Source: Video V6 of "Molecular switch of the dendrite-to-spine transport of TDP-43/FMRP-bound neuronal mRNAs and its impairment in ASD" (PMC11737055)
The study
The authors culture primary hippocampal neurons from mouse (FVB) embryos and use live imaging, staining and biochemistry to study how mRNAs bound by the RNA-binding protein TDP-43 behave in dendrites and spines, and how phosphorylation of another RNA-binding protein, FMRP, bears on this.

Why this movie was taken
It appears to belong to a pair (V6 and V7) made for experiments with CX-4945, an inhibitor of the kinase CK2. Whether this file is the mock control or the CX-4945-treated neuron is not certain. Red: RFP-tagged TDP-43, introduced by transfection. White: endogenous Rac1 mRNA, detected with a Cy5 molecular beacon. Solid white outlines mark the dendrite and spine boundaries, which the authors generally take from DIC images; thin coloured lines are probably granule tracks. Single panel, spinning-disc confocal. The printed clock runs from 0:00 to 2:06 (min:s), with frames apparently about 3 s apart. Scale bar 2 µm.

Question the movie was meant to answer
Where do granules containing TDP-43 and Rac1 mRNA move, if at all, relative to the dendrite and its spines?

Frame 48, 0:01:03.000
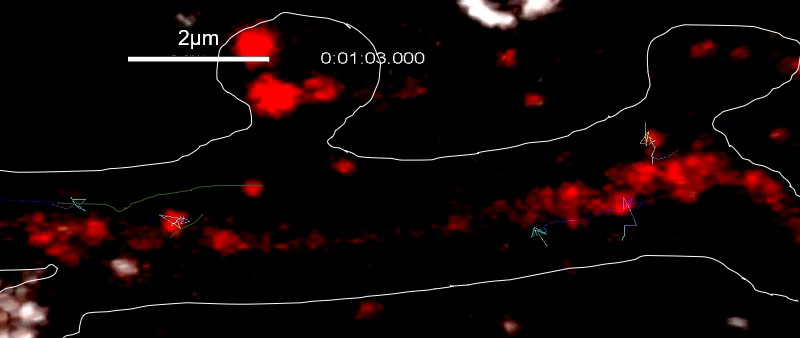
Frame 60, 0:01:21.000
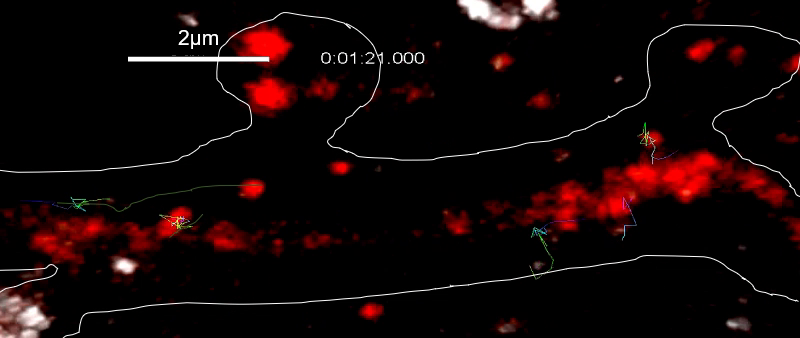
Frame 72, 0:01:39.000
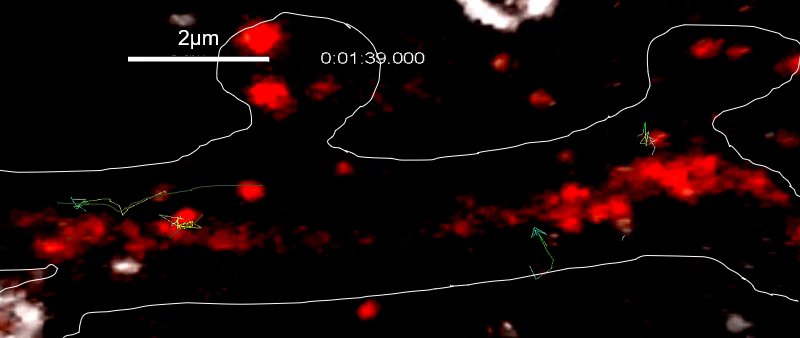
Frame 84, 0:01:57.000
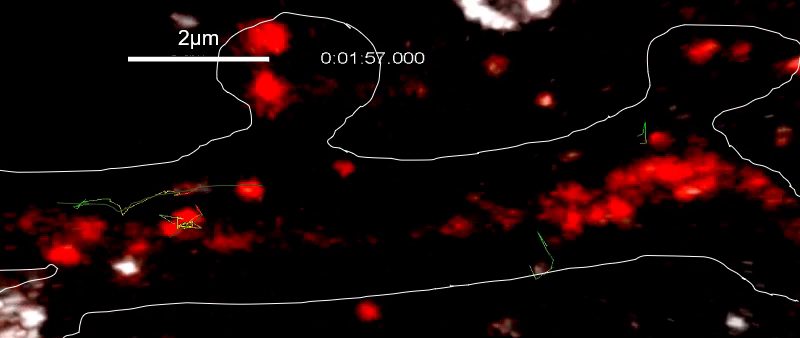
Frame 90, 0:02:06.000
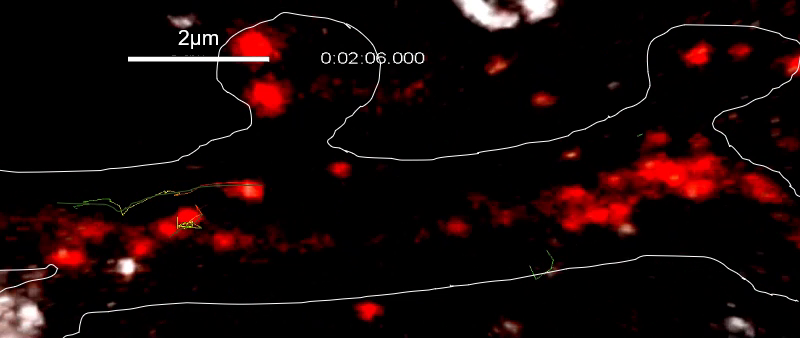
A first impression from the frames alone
A TDP-43 granule makes stop-and-go runs that end on a stationary TDP-43 punctum under the spine. Seen: a faint punctum advances in three steps with pauses and no clear reversal, about 2.3 µm in about 50 s, while neighbours hold. It then forms one elongated body with a punctum that had sat there for most of the movie. Known: dendritic RNA granules alternate runs and pauses, and can dock near spines. Inference: the resident TDP-43 punctum could be a capture or hand-over site, so TDP-43 assemblies would act as docks as well as cargo. Docking, fusion and optical overlap cannot be separated, and it is one encounter at the end of the movie.

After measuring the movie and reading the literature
A moving TDP-43 granule reaches a parked spot
In one movie, one small TDP-43 granule moves 2.3 µm in runs and pauses and ends touching a parked TDP-43 spot at the base of a spine, but the film stops about 3 seconds later, so whether the spot catches it is untested.

The docking claim cannot be tested here. It rests on one encounter in one movie, filmed for one 3 s interval after contact in a single plane, and it repeats in 0 of 4 other movies inspected by eye.

The trip itself is real. In a neuron that is probably the mock control (inferred from the legends, a check, and from spine entry in the companion movie), a small TDP-43 granule hovers, then travels 2.28 µm in 51 s to a TDP-43 punctum parked at the base of the first spine. Fifteen of 17 intervals are zero or forward; two are backward by no more than the jitter of a fixed spot. Before arrival, 0 of 20 frames show a spot in the main corridor; from frame 68, 12 of 12 do. Frames 58-64 are faint, and at frame 84 the mover is split, so those positions are less certain.

Rac1 beacon signal appears on the mover, clearly at frames 74, 82, 84 and 86, but exceeds 30 in only 5 of 11 frames. Two spots outside the outline flash as brightly, so steady carriage of mRNA is likely but not proved.

In frames 88 and 90 the two bodies form one elongated blob, with fitted centres about 0.2 µm apart. Summed red looks additive by component but rises 11-17% in a wider window, and the resident is near-saturated; it cannot tell docking from fusion or overlap. Beacon signal lies on both bodies at frame 88 and only over the resident at 90, which invites a hand-over reading. Yet the resident flashed in 3 of 30 earlier frames, and total beacon signal halves between 88 and 90.

The stop coincides with contact, which favours docking. But the mover had hovered or slowed at three earlier places, once for about 15 s, with no such punctum on its path. The resident's brightening levels off near frame 64, before contact, so it does not record this arrival.

The source paper counts spine-base pauses: 37% of mock granules pause, and those that enter wait 99 s on average. Nearest other work that I opened is Rgs4 mRNA docking near synapses (PMC6639396). What remains new is one contact with no shown consequence. Fig. S3, Table 4, Figs 1 and 2 were viewed; Figs 3-7, MOESM14, MOESM25 and the cited outlining example were not, and no calls remain. Observation confirmed; cause of the stop untested; dock reading about 8%.

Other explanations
1. Docking or capture by the resident (about 12%). For: the stop coincides with contact. Against: 1 encounter, one 3 s interval; earlier pauses needed no punctum; 0 of 4 other movies show it.
2. Fusion or mRNA hand-over (about 6%). For: beacon lies on both bodies at frame 88 and only over the resident at frame 90; wide-window red rises on contact. Against: the resident flashed beacon above 30 in 3 of 30 frames before contact (frames 62, 68, 76: 50, 47, 67; after contact 101, 71), and two spots outside the drawn outline do so in 11 and 9 of 32 frames, up to 116. Beacon sum falls from 12.8k to 6.3k between frames 88 and 90, so signal is not conserved.
3. Optical overlap at different depths, or a pass caught midway (about 10%). For: single plane, separation near the resolution limit. Against: hardly any advance in the last interval.
4. False linking (about 2%): excluded from frame 68 (0 of 20 versus 12 of 12); open for frames 58-64.
Drift: reference spots shift 2-3 px against a 162-px path, so it cannot explain the run.

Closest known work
Nearest: PMC6639396 (opened, passages): Rgs4 reporter mRNA granules in hippocampal dendrites run, interrupt and dock near PSD-95 clusters; about half are stationary over 1 min. Same: run-and-pause and stopping near synapses. Different: RNA, and docks are measured against synapses.
PMC11737055 (source, opened): same granules, pauses at spine bases counted; encounter not described in passages read.
PMC10914971 (opened, passages): BDNF mRNA granules become stationary under spines after chemical LTP; different RNA and stimulus.
PMC13335923 (opened, passages): moving and stationary STAU2 granules, droplet fusion in vitro; no docking of a mover on a resident in passages read.
PMC9133736 (opened, passages): TDP-43 granules in axons classed motile, oscillatory, stationary; no such docking in passages read.
PMC5783941 (not opened; search abstract): neuronal mRNPs alternate ballistic runs and static localization.
Left as new: one contact between a moving TDP-43 granule and a stationary TDP-43 punctum at a spine base, with no shown consequence.

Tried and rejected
Drift and random linking as the source of motion: rejected.
Resident growth as recruitment: not supported. Mean red rises from 3.4 to about 22. Against a simple global rise, the resident's share of mean red also climbs, from about 2-3 to 4-5, but it levels off near frame 64, before contact. Another stationary punctum grows more over frames 28-86 (2.4k to 74.9k, against 7.5k to 92.2k for the resident), while a third only doubles, so growth is uneven and unexplained.
Summed red as evidence of fusion: uninformative, the two windows disagree and pixels saturate.
Beacon position as mRNA transfer: rejected as evidence because of flicker. The same flicker limits the claim that the mover steadily carries Rac1 mRNA (5 of 11 frames).
Contacts in MOESM32: too crowded.
Not done: chance-encounter rate (one mover).

